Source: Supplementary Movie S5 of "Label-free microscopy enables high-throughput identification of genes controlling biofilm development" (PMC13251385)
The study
The authors film bacteria growing undisturbed at the bottom of microtiter wells with low-magnification brightfield microscopy, measure biofilm from how much light it blocks, and use this to study genes in the human pathogen Streptococcus pneumoniae.

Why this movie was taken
It shows a mutant of model strain D39 lacking both the capsule genes (Δcps) and cbpA, which encodes choline-binding protein A, an abundant surface protein known as an adhesin to host cells. The parental strain for comparison is D39Δcps, filmed separately (Movie S3). Single panel, no stain or fluorescent marker; grey level is transmitted light, and denser material that scatters more light looks darker. For display, the authors describe evening out local contrast and background brightness over time, so overall brightness is not a direct measure of growth. By the general methods, cells were seeded at about 1,000 per mL in Columbia broth and grown static at 37 °C. 4x objective, one frame every 30 min for 24 h (clock printed, 00:00 to 24:00 h). Scale bar 500 µm.

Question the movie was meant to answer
How does growth at the bottom of the well look over 24 h in this strain lacking cbpA, in form, timing and amount?

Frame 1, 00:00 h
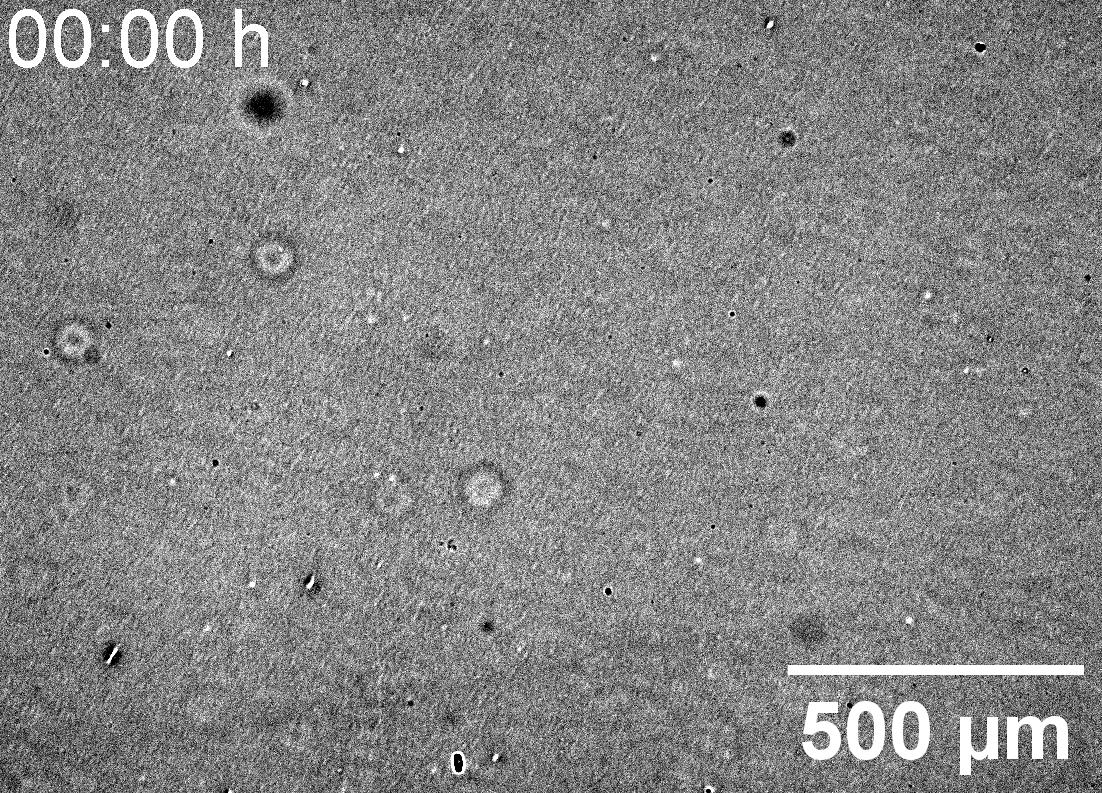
Pneumococci are non-motile cocci about 1 µm across that divide into pairs and short chains, ferment sugars to lactic acid, and reach the bottom of a still well only by settling or by growing there. Their wall and membrane teichoic acids carry phosphocholine, which anchors a family of surface proteins: CbpA, known for binding host receptors and complement factor H, and the hydrolases LytB, which separates daughter cells, and LytA, which lyses cells, typically in stationary phase. In other work, losing the capsule exposes this surface and favours attachment, and pneumococcal biofilms are held together partly by DNA from lysed cells. Without capsule or CbpA, these cells test whether an adhesin for host tissue also matters for growth on a surface without host cells; the answer needs comparison with D39Δcps.

At 00:00 h the population is only an inoculum, with no colony or film blocking light at the well bottom. About 1,000 cells per mL probably puts only a handful to a few tens of founders over this area, each near the resolution limit at 4x. The scattered specks and rings cannot be identified as bacteria; most are probably dust or plastic flaws, so only spots that grow will count.

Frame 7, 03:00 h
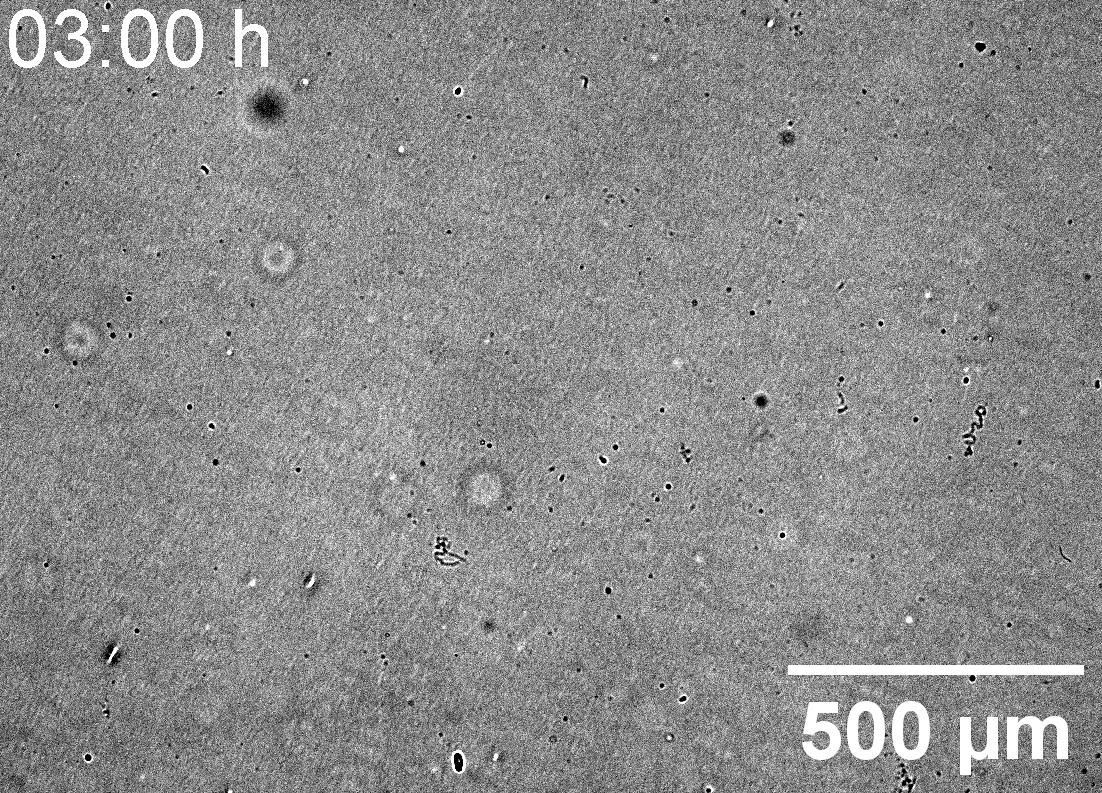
The founders are now growing, and their daughters stay joined as chains. At least five strings or clumps now lie on the well bottom. One, left of centre, sits where a faint string about 25 µm long was visible at 00:00 h; only a compact speck remained there until 01:00 h, and it then grew into a small ring, a loop and a folded tangle, so the original mark was probably a founder. Another, far to the right, first appears at 02:00 h already about 75 µm long, so it probably grew in the broth and settled. One coccus doubling every 30 min would give only about 16 cells by then, so that founder was probably a short chain already when filming began. The string folds within an hour, as expected if cells divide along its whole length while friction or contact holds parts in place.

Chaining suggests that septal splitting lags behind division. LytB does this splitting, and cells without it form long chains (PMC4633669), though its activity is not shown here. Small dark spots also accumulate; many stay compact, so they could be settled debris or cells not yet growing. The bottom remains mostly bare, with no continuous biofilm.

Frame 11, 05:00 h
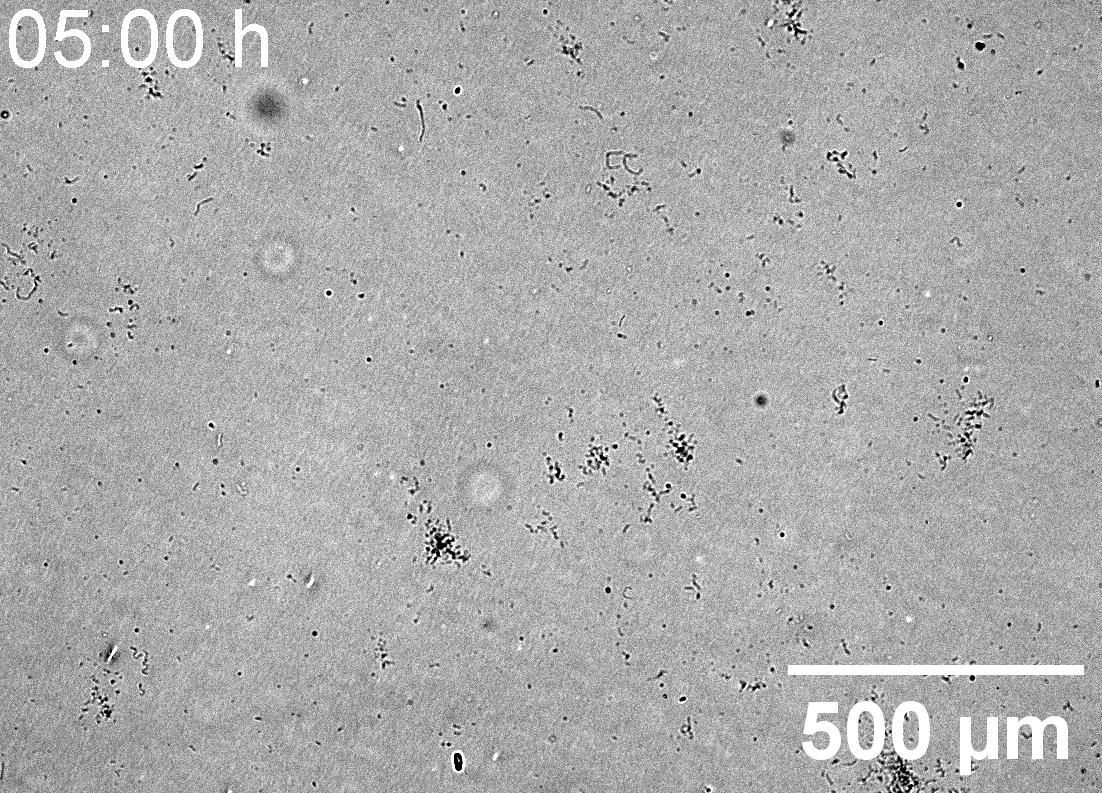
The population is now expanding in two ways: clusters already on the bottom keep dividing in place, and new chains keep arriving from the broth. The folded tangle left of centre fills in by 04:00 h and is a dense clump roughly 80 by 50 µm by 05:00 h, with loose pieces trailing toward the upper left. To its right, compact spots have become clusters, so some marks I held as possible debris were founders.

Long chains appear abruptly, such as one near the left edge at 04:00 h, too fast for growth there, so they probably settled. Several then give way to groups of shorter pieces, and the string far to the right has become a loose patch of them. Daughter separation is therefore delayed rather than blocked, probably through LytB or similar hydrolases, though mechanical breakage is possible. The pieces remain close together, consistent with still broth and weak attachment. Clusters remain isolated on a mostly bare surface, and CbpA's role still needs the parent.

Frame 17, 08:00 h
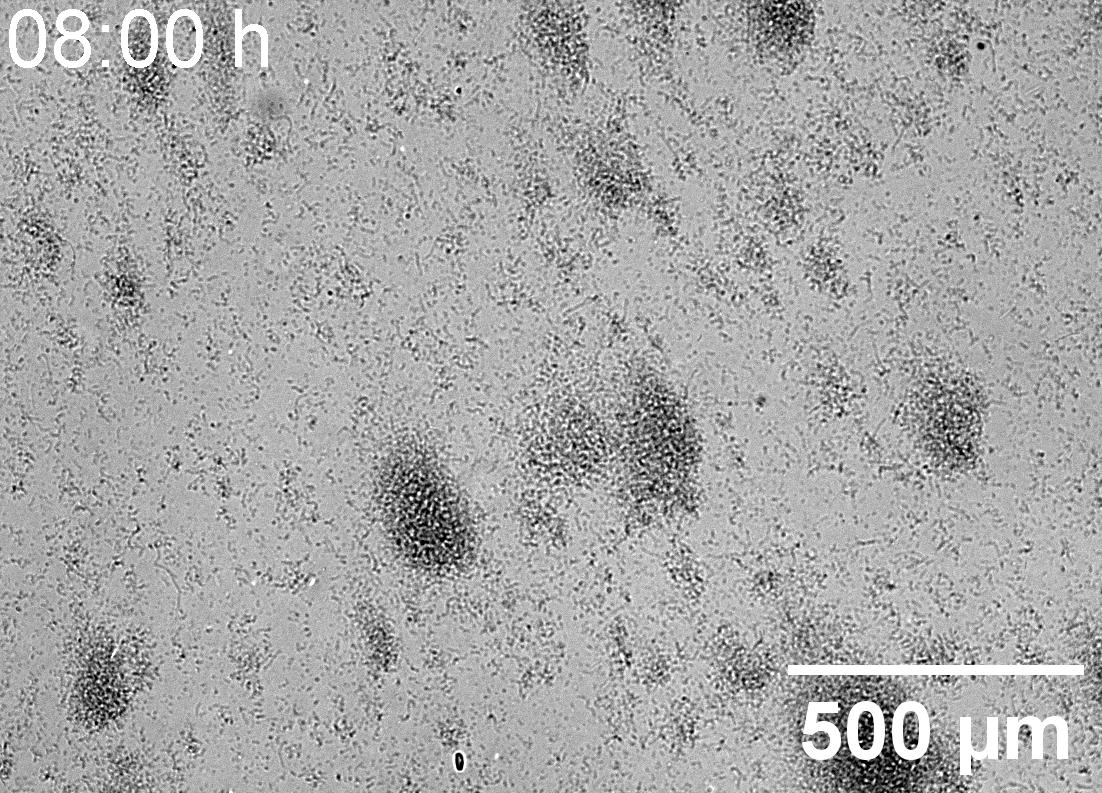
The population is in rapid growth, and the dispersed clusters are becoming dense microcolonies because most daughters stay beside their parents. The clump left of centre fills in its ragged outline by 07:30 h and is about 150 by 245 µm by 08:00 h, roughly eleven times its area at 05:00 h, or three and a half doublings of area. If cells double every 30 to 40 min, as pneumococci can in rich broth, numbers would rise more than that, so the clump is probably also thickening, while some cells leave. The loose patch far right becomes compact, and neighbours to the right of centre grow into each other.

Between colonies, pairs and short chains multiply into a sparse lawn, especially after 06:30 h, probably by local division plus settling. Several colonies spread mainly toward the upper left, with sharper opposite edges, and the middle of the clump shifts about 60 µm that way. Colonies of the parent, in its own well, spread with no steady preferred direction, so weak flow or tilt in this well may be carrying loosely held cells. Capsule-less cells can therefore build microcolonies without CbpA.

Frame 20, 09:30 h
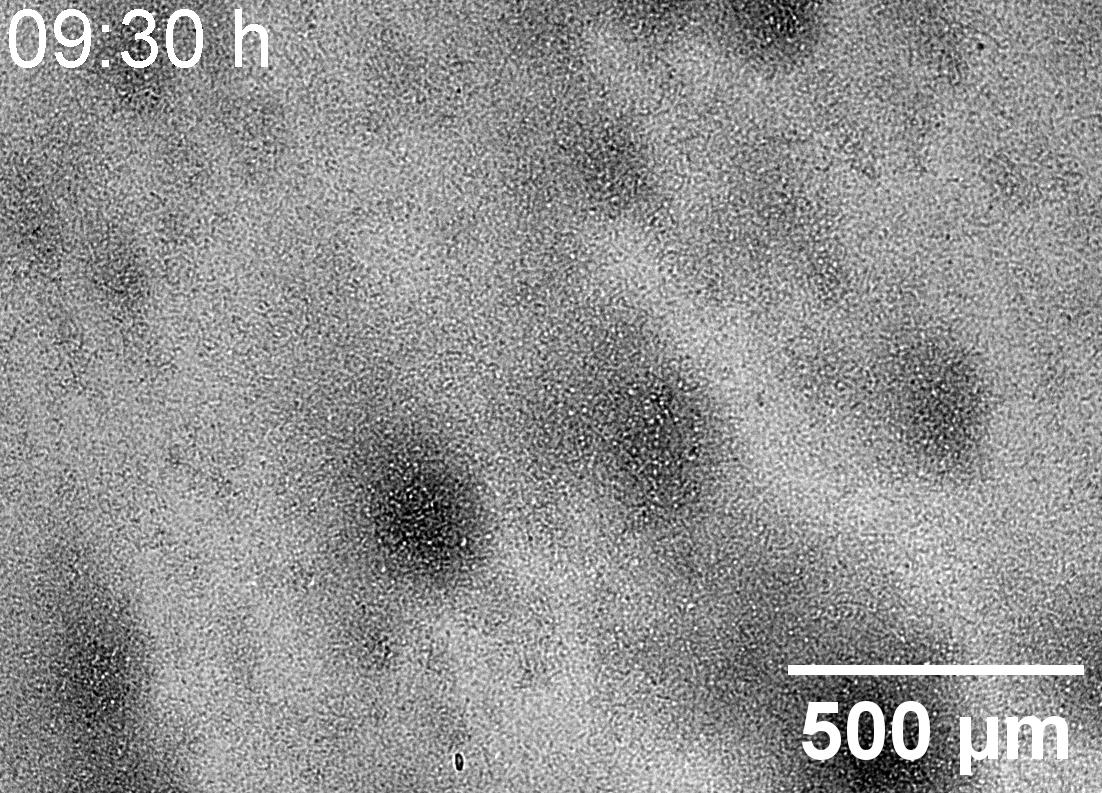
The population closes over the well bottom in this interval, shifting from separate microcolonies to a nearly continuous layer. The lawn between colonies thickens by 08:30 h, covers most bare plastic by 09:00 h and is a fine, unbroken grain by 09:30 h. At the doubling times assumed earlier, 90 minutes gives about a five- to eightfold increase, so division alone could fill the gaps, though settling probably adds cells.

The microcolonies persist as denser centres, but loose cells spread from them toward the upper left. The large colony at lower right sends out a broad plume between 08:00 and 09:00 h, far faster than non-motile cocci could spread by division alone, which strengthens the case for weak flow or sliding. The clump left of centre now looks rounder, perhaps because its outskirts have dispersed or been masked by surrounding growth.

Cells without CbpA can therefore cover the surface, but coverage does not prove attachment: settled or suspended cells would also block light.

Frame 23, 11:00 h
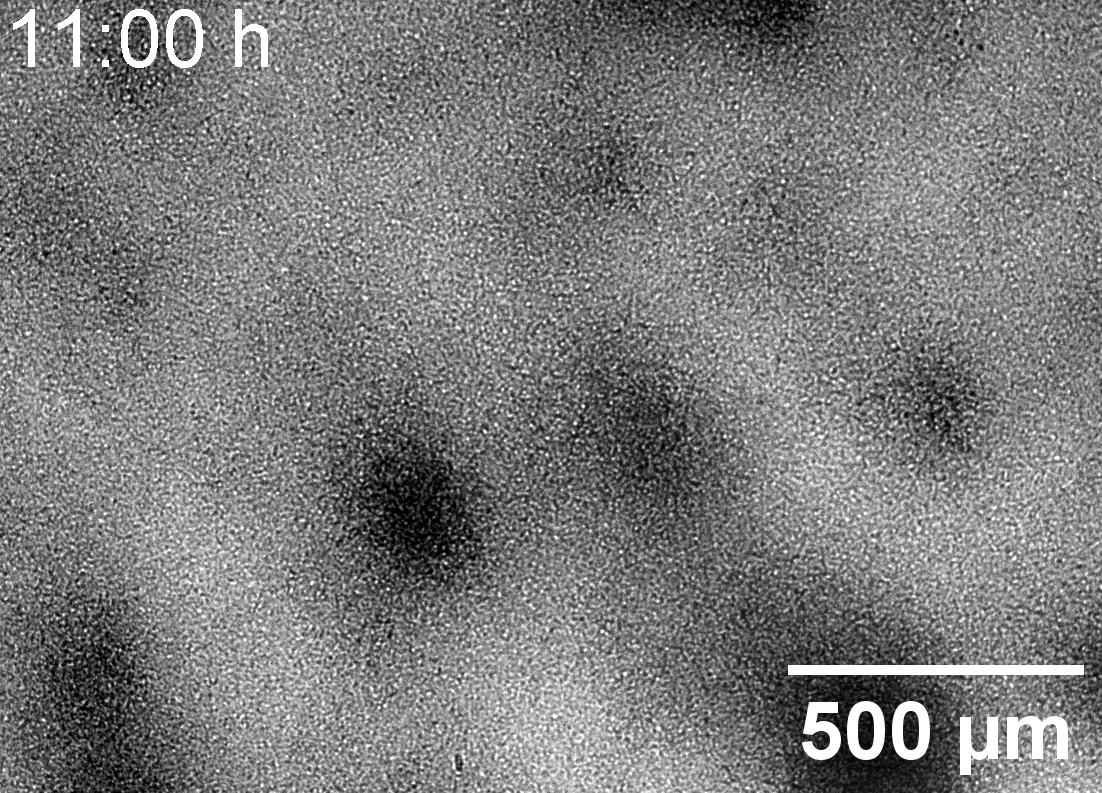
The population has shifted from covering the well bottom to building up on it, and it is still on the move. The fine pattern of cells is almost completely renewed from one half-hour to the next, as expected if new cells keep piling on and loose cells keep drifting, in the layer or the broth above. The parent, filmed separately, keeps more of its pattern over these hours. The fixed mark near the bottom edge, probably a flaw or debris, steadily fades, as expected if more cells scatter light around it, though a slight focus change could contribute.

The clump left of centre stays in place while its core becomes slightly denser and its margin broader and more diffuse, and a small satellite below it merges into the haze. The far-right colony loses its sharp edge and blurs into its surroundings without clearly shrinking, probably because the surrounding layer catches up. Contrast adjustment prevents ranking these gains.

From about 1,000 cells per mL, 19 doublings at 30 to 35 min would give roughly 5 × 10⁸ per mL at 9.5 to 11 h, so nutrient depletion and lactic acid may soon slow growth. No clearing suggestive of widespread lysis is visible.

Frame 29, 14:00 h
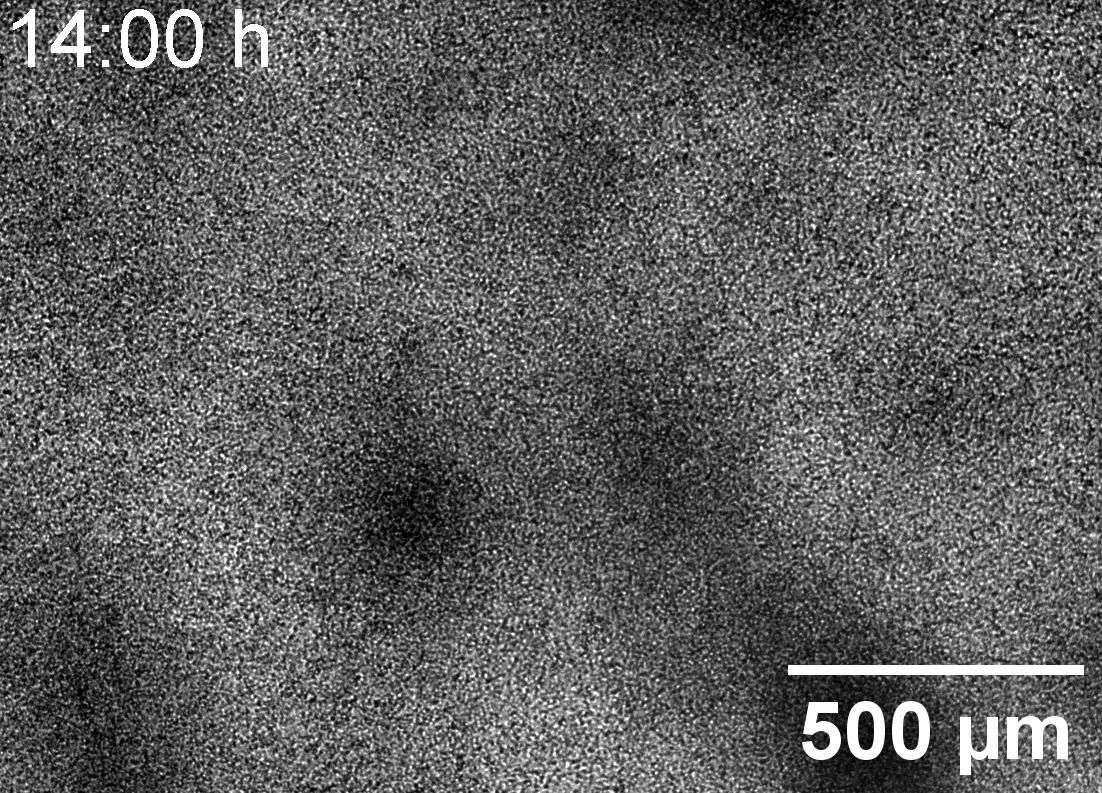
The population is settling and evening out into a thick, continuous layer, probably as it moves from rapid growth toward stationary phase. From 11:30 h much of the fine pattern recurs from one half-hour to the next, where before it was almost wholly renewed, so most cells have abruptly stopped shifting. Crowding, slower division or settling of the last loose cells could each cause this. Because the grain persists in place, it is mostly cell material rather than random camera noise, and its coarsening may reflect packed chains or small clumps.

The spaces between colonies gain density relative to the cores, and the density differences across the layer shrink by about a third between 11:00 and 14:00 h. The far-right colony fades to a faint smudge, and the clump left of centre stays in place but stands out less. Crowded cores, where nutrients run short and lactic acid collects first, would probably slow first while settling cells fill the gaps. Loss of cells from the cores, or contrast adjustment, could look the same.

The fixed mark near the bottom edge stays faintly traceable until about 13:30 h and is then lost among the cells. No new plumes, holes or peeling sheets appear, so there is no sign of mass detachment or patchy lysis; uniform loss could be hidden. Whether the layer is attached remains untested.

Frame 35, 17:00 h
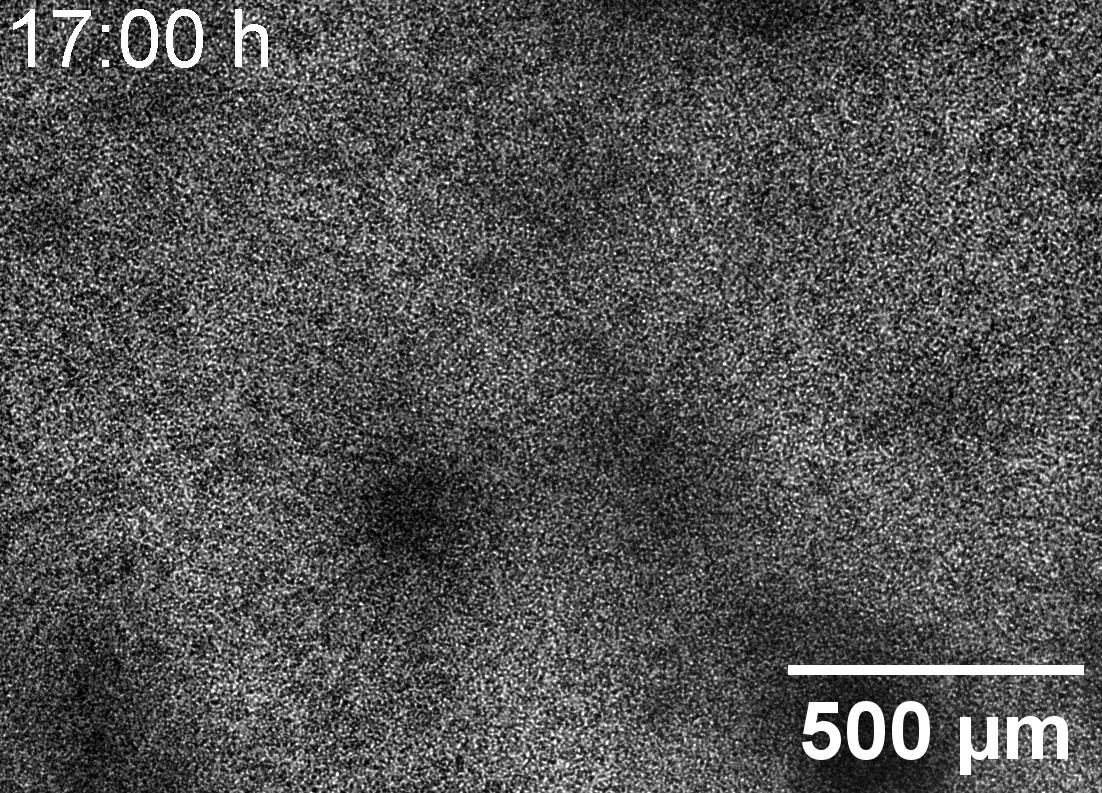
The population finishes rearranging in this interval, as expected of a culture entering stationary phase, when spent nutrients and lactic acid halt net growth. The layer stays continuous and the main dense regions keep their places: the clump left of centre, the band to its right, and the lower-left and lower-right colonies. The evening-out continues until about 16:00 h and then levels off; the clump's core loses about a fifth of its contrast with the layer, and the far-right colony is only a trace. Settling cells filling the gaps, slow loss from the cores, or contrast adjustment could explain this.

Meanwhile the layer takes on a fine mottle of small denser and thinner patches, tens of µm across, which keep their places increasingly well toward 17:00 h. The cells are therefore becoming locked in position, perhaps by packing or by matrix, though a close-packed sediment would also hold still.

Stationary phase is when LytA typically lyses pneumococci, yet no holes, clearing or lifting sheets appear. Scattered or uniform lysis could still be under way, since contrast adjustment hides overall loss and cell remnants also scatter light. The layer therefore persists without CbpA, at least undisturbed; its strength and amount remain open.

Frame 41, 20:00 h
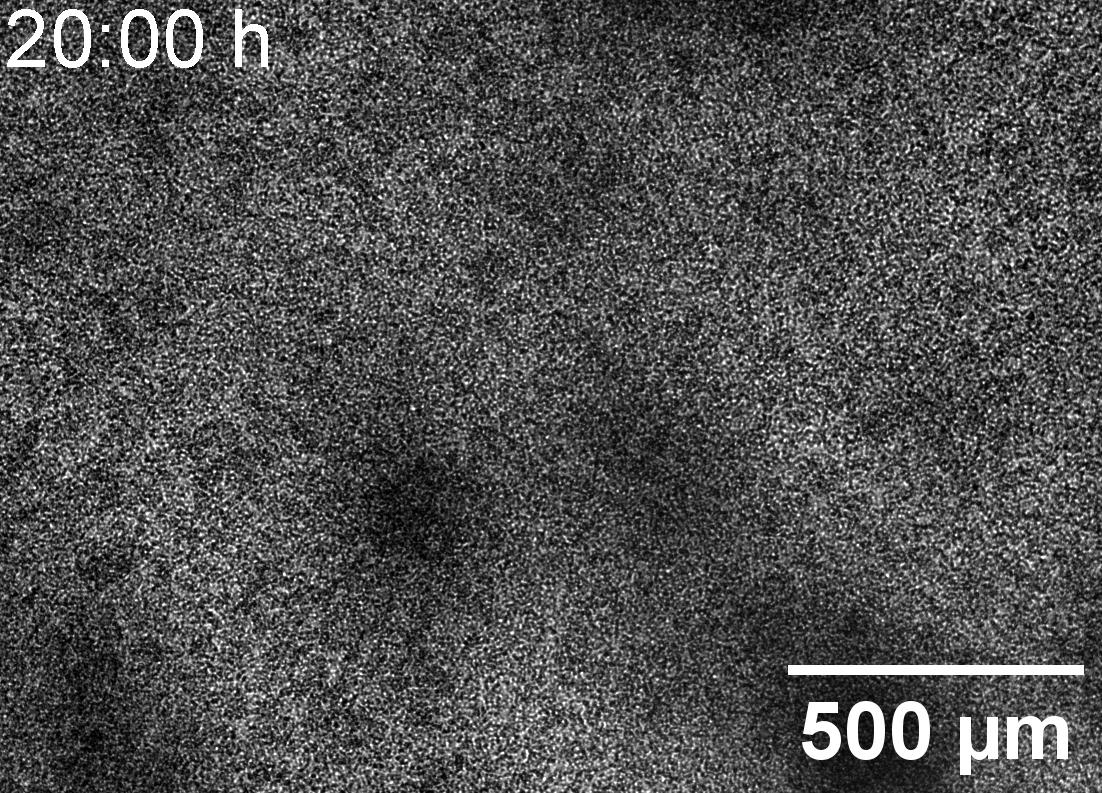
The population shows no clear large-scale change over these three hours, which fits a stationary-phase layer in which division has stopped or is balanced by cell loss. The clump left of centre, the band to its right and the lower colonies keep their places and outlines. The evening-out does not visibly continue, so settling and redistribution have probably almost finished. Small denser patches among the cells stay in the same places from frame to frame and gain no contrast, so they are immobile groups of cells rather than new growth. The fine pattern itself becomes steadily more repeatable, so the last shifting of cells is dying away.

The layer shows no holes, lifted edges or clearing, so several hours of probable starvation and acidity have not triggered patchy collapse. LytA could still be lysing scattered cells, and the released DNA might help bind the survivors, but neither is visible here. A layer this opaque could also hide modest gains or losses. Cells without CbpA therefore stay in place while undisturbed, as a loose sediment of non-motile cocci also would.

